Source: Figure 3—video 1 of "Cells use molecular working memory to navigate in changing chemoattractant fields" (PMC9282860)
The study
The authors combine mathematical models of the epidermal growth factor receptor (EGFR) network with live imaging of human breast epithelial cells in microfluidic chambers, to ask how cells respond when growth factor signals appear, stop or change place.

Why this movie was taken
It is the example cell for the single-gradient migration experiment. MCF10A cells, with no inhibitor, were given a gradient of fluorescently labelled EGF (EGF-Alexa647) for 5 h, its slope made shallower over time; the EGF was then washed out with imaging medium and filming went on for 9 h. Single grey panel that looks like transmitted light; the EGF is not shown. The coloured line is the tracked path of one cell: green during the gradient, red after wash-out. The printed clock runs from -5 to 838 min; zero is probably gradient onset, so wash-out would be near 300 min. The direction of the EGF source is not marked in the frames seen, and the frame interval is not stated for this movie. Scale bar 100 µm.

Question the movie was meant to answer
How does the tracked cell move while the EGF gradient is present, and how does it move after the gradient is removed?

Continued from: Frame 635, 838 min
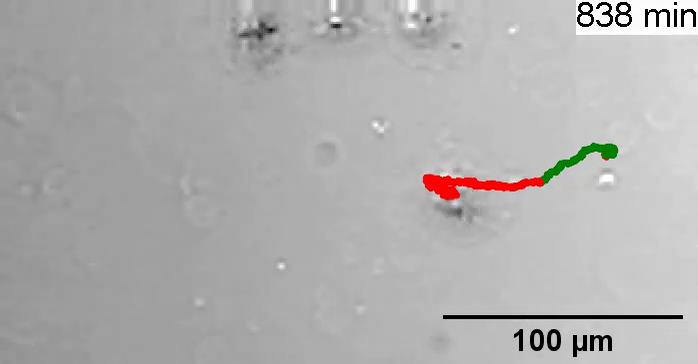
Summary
In MCF10A cells, EGF activates EGFR, which, from other work, can bias Rac-driven actin assembly toward one side. Adhesions then give traction while myosin draws the body forward. The tracked cell started as a spindle with no clear front. Under the gradient its body rounded and compacted while a thin lamella spread on most sides from about 30-50 min, with almost no travel by 108 min. Between about 110 and 155 min the source-facing side extended and the opposite side withdrew, leaving one front, and the cell crawled up-gradient at roughly 0.15–0.3 µm/min, ending about 30 µm from its start at 300 min.

After nominal wash-out it kept the same front and direction, moving about 45 µm further at mostly 0.1–0.25 µm/min, with pauses. The ruffled fan faded from about 510 min, the cell broadened across its path into a round, thinly spread shape, and the body stopped near 574 min. The old source-facing margin then withdrew and the cell wandered slowly, ending about 13 µm from its furthest point. A front maintained for hours and then lost fits transient memory. Neither EGFR activity nor residual EGF is visible, so the molecular carrier of that memory remains unknown.

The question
While the gradient was present, the cell first delayed, then migrated toward EGF (228 min frame; gradient track complete at 300 min). After removal it continued almost straight in the same direction for about 4.5 h (414 min), stalled from about 574 min (601 min), then drifted without a lasting front (838 min). The movie answers the movement question clearly for this cell. It answers the cause only partly: actual EGF clearance is not shown, and it contains no EGFR readout, uniform-EGF control or gradient reversal. In the paper's companion movie, a cell given the EGFR inhibitor Lapatinib at wash-out gained no further ground toward the old source, turned aside and later moved back. That fits a need for continuing EGFR kinase activity, but it is one cell against one, and that cell was already slowing before wash-out. One cell moving in one direction cannot separate gradient memory from spontaneous persistence.

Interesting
1. Spreading preceded polarity: the spindle was lost within about 20 min, a thin margin surrounded much of the cell by about 60 min, but one front took until about 110–155 min. EGF may first switch on protrusion everywhere, and the gradient then decide which side keeps it. Fairly sure of the order, unsure of cause. Test: image EGFR, Rac and paxillin reporters together, in uniform versus graded EGF.

2. Front and body advanced alternately after wash-out: the front paused near 414 min while the body crept, then gained 8–10 µm by 468 min ahead of it. Protrusion and contraction may be loosely coupled. Moderately sure, given short steps and focus changes. Test: traction force microscopy, with mild myosin or Arp2/3 inhibition.

3. Loss of direction looked like polarisation in reverse: the ruffled front faded before the body stopped, while a thin margin and flickering spots remained around a widening, rounder cell. Memory loss may mean losing the spatial organisation of actin activity, not activity itself. Moderate confidence for the respreading, low for the flicker, because focus affects it. Test: TIRF imaging of F-actin with a Rac sensor through the loss of direction, with and without Lapatinib added at wash-out.

